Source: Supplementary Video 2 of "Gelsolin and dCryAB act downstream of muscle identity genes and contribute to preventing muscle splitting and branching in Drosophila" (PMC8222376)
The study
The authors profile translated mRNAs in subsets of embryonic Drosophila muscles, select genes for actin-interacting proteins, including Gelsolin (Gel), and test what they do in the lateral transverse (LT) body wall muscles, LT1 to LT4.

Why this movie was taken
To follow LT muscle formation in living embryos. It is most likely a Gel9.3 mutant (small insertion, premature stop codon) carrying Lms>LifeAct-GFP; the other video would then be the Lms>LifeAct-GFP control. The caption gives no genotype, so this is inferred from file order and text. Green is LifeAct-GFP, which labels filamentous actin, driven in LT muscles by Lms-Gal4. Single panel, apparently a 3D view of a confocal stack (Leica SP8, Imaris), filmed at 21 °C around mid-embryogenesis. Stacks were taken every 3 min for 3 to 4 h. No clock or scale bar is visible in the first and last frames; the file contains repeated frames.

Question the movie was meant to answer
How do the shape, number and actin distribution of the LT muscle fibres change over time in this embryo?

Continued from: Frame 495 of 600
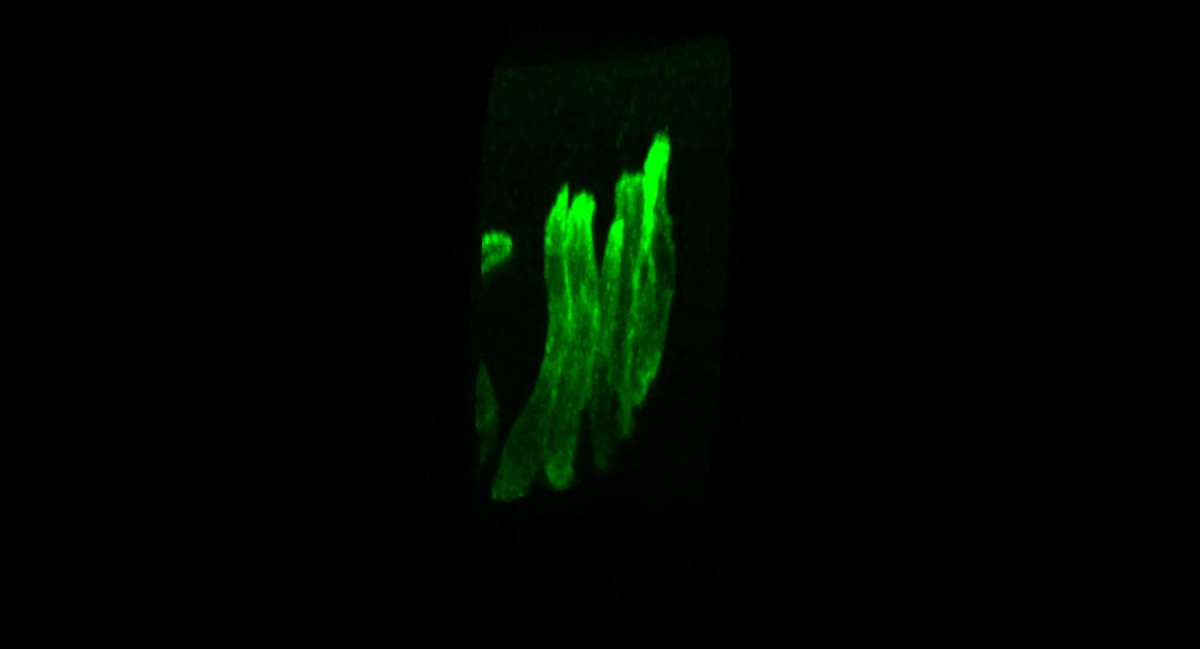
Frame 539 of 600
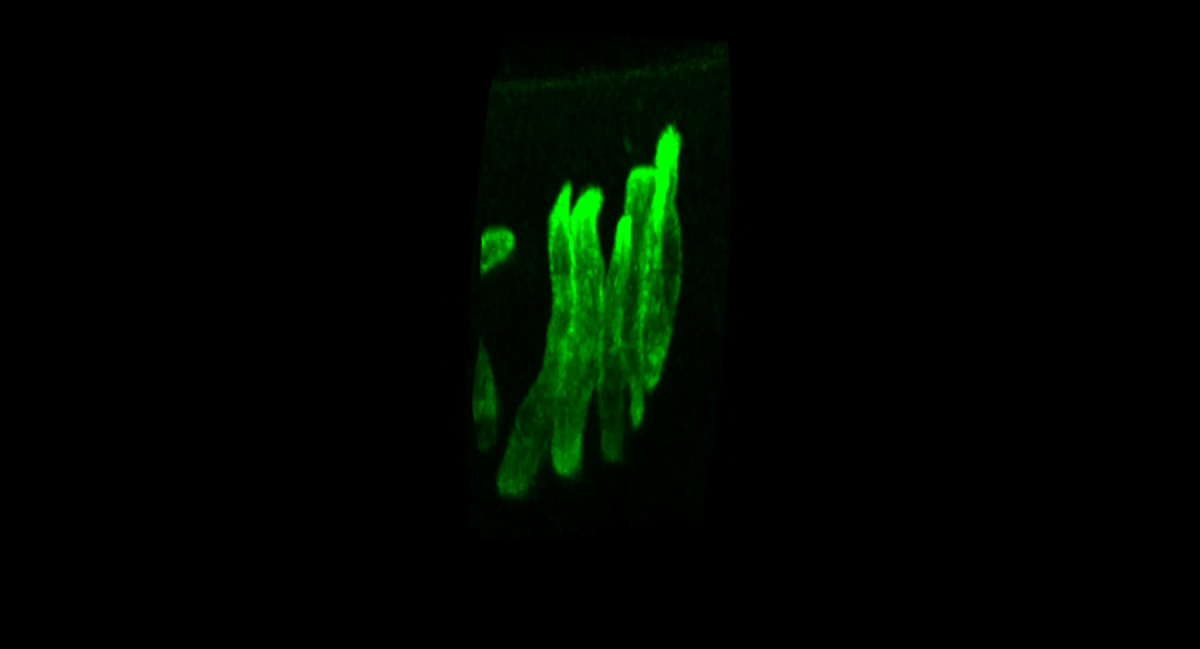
The LT myotubes hold their dorsal ends in place beneath dense F-actin caps, as expected if the ends are anchoring, though stalled tips would look similar. The short fibre's conical tip fills into a solid cap, and the broad-shouldered fibre acquires a smooth, actin-lined blunt edge. Such edges could mark actin recruited to adhesion sites under rising tension, but neither adhesions nor tendon cells are labelled, and near-saturated caps hide any further gain.

Below the tall fibre's cap, the fork does not widen. One arm aligns with the cable and the other breaks into speckles, which favours overlapping or remodelling borders over active splitting. The outer bulge keeps an actin-poor interior.

The short fibre now appears continuous with the dim ventral finger, which resolves as a blunt-ended cylinder. This strengthens a count of about five fibres, although projection still leaves its origin open: an extra founder, an earlier split or misrouting could each explain it, with or without Gelsolin loss. The late upward shift of the ventral ends, together with the whole set, probably reflects tilt or drift more than contraction.

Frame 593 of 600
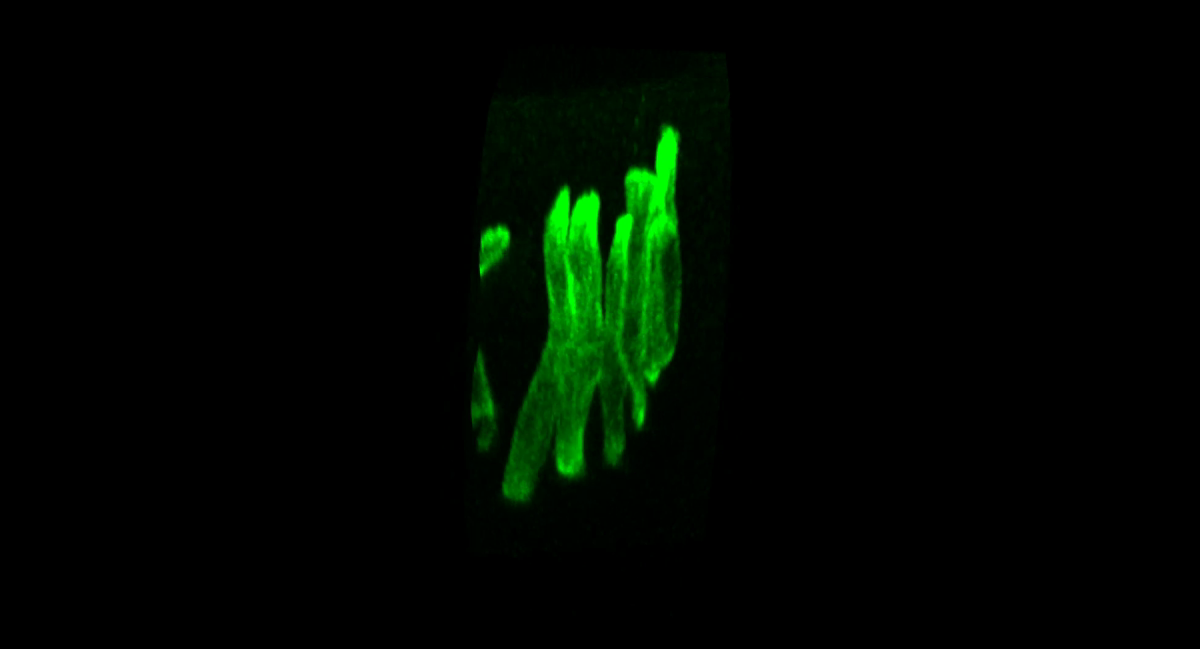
The LT myotubes keep their actin-capped dorsal ends in place while a new actin-rich edge forms where the tall fibre's neck widens into the outer bulge. A faint arc crosses there early in the interval; after about 12 min an oblique bright edge stands beneath the tall cap, and within about 6 min it broadens into a shoulder over the actin-poor bulge. The tall fibre's outer wall stays continuous with the bulge, so they do not visibly come apart. In the paper's other movie, probably the control, the outermost fibre likewise has a tall narrow neck, an actin-poor body and a short ventral end. Neck and bulge are therefore probably one fibre, presumably LT4. The new edge could be cortical actin reorganising within it, or a hidden fibre end exposed by tilt.

The narrow-tipped member of the left pair fills into a dense cap like its neighbour's, so actin enrichment now marks nearly every dorsal end, though caps are largely saturated. Ventral ends stay mostly dimmer and largely in place, and no striations are resolved.

Five dorsal ends, or six if the new edge is one, accompany about five ventral ends, against four expected fibres. An extra or split fibre would fit disturbed actin turnover after Gelsolin loss, but ends are not fibres, and neither splitting nor genotype is established here.

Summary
LT muscles are syncytial fibres that elongate, explore with actin-rich ends and then attach to tendon cells. The movie holds 69 stacks, about 204 min at 3 min each. The myotubes begin as two ragged groups with cortical F-actin (frame 1). Over about 80 min the left, blunt pair lengthens by about a quarter, apparently at both ends, while dorsal ends put out and withdraw probable filopodia (frames 11 to 239). Actin foci between fibres reshape or disperse, but no myoblast entry is visible, and the first focus outlasts typical fusion foci of 9 to 25 min (PMC4546610).

From about 90 to 140 min, spikes become scarce, outlines smooth and clefts open between fibres (frames 267 to 421). Compact F-actin caps then mark more dorsal ends while tips barely advance, until nearly every dorsal end is capped at about 200 min (frame 593). This fits the known loss of LT filopodia as integrin-based attachments form (PMC6127725), although tendon cells are unlabelled and stalled tips could look similar. Mid-fibre LifeAct-GFP rises about threefold too, so reporter build-up probably contributes. No striations appear. Fibres look roughly a tenth shorter late on, as they also do in the paper's other movie, so tilt or normal rounding could explain it.

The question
The movie answers partly. Shape is clearest: irregular, closely packed myotubes (frames 1 and 85) become smooth, separated, unequal fibres (frames 421 and 593). Actin distribution also changes visibly, from borders and transient foci to compact dorsal caps. However, near-tip signal in the left pair stays roughly twice mid-fibre signal, and late caps saturate, so stronger dorsal enrichment is not shown.

Number remains uncertain. The initial two groups resolve into about five ventral ends and five, possibly six, dorsal ends by frame 593, against four expected fibres. The other movie, probably the control, resolves four fibres. This suggests an extra or split fibre here, but hidden fibres becoming visible would look the same, and no splitting is seen. One hemisegment per movie and unconfirmed genotypes cannot attribute this to Gelsolin loss.

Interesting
1. Dorsal ends end up much brighter for F-actin than ventral ends, whereas both ends are similarly bright in the other movie. Ventral attachment may be delayed here, or the ventral ends may simply lie deeper. Confidence is moderate for the asymmetry in this view and low for the cause. Integrin and tendon-cell labelling, with a cytoplasmic marker for normalisation, would test it in both genotypes.

2. An actin-rich edge forms late where the tall fibre widens into its actin-poor outer bulge (frames 539 to 593). The outer wall stays continuous, and the other movie's outermost fibre has a similar neck and body, so this is probably one fibre, presumably LT4, rather than a split. The short fibre ending in the dim ventral finger and the broad-shouldered fibre are then the better candidates for an extra one. Confidence is low. A membrane marker with labelled nuclei, photoconversion of one fibre, and an early count of founder nuclei would test it.

3. Fibres stay crowded at mid-length while their ends splay, with actin strands between groups around frame 267 and a faint transverse band at frame 593. Neighbours may adhere or cross there. Confidence is low because of projection. Single optical sections, adhesion markers and laser ablation of one fibre would test it.

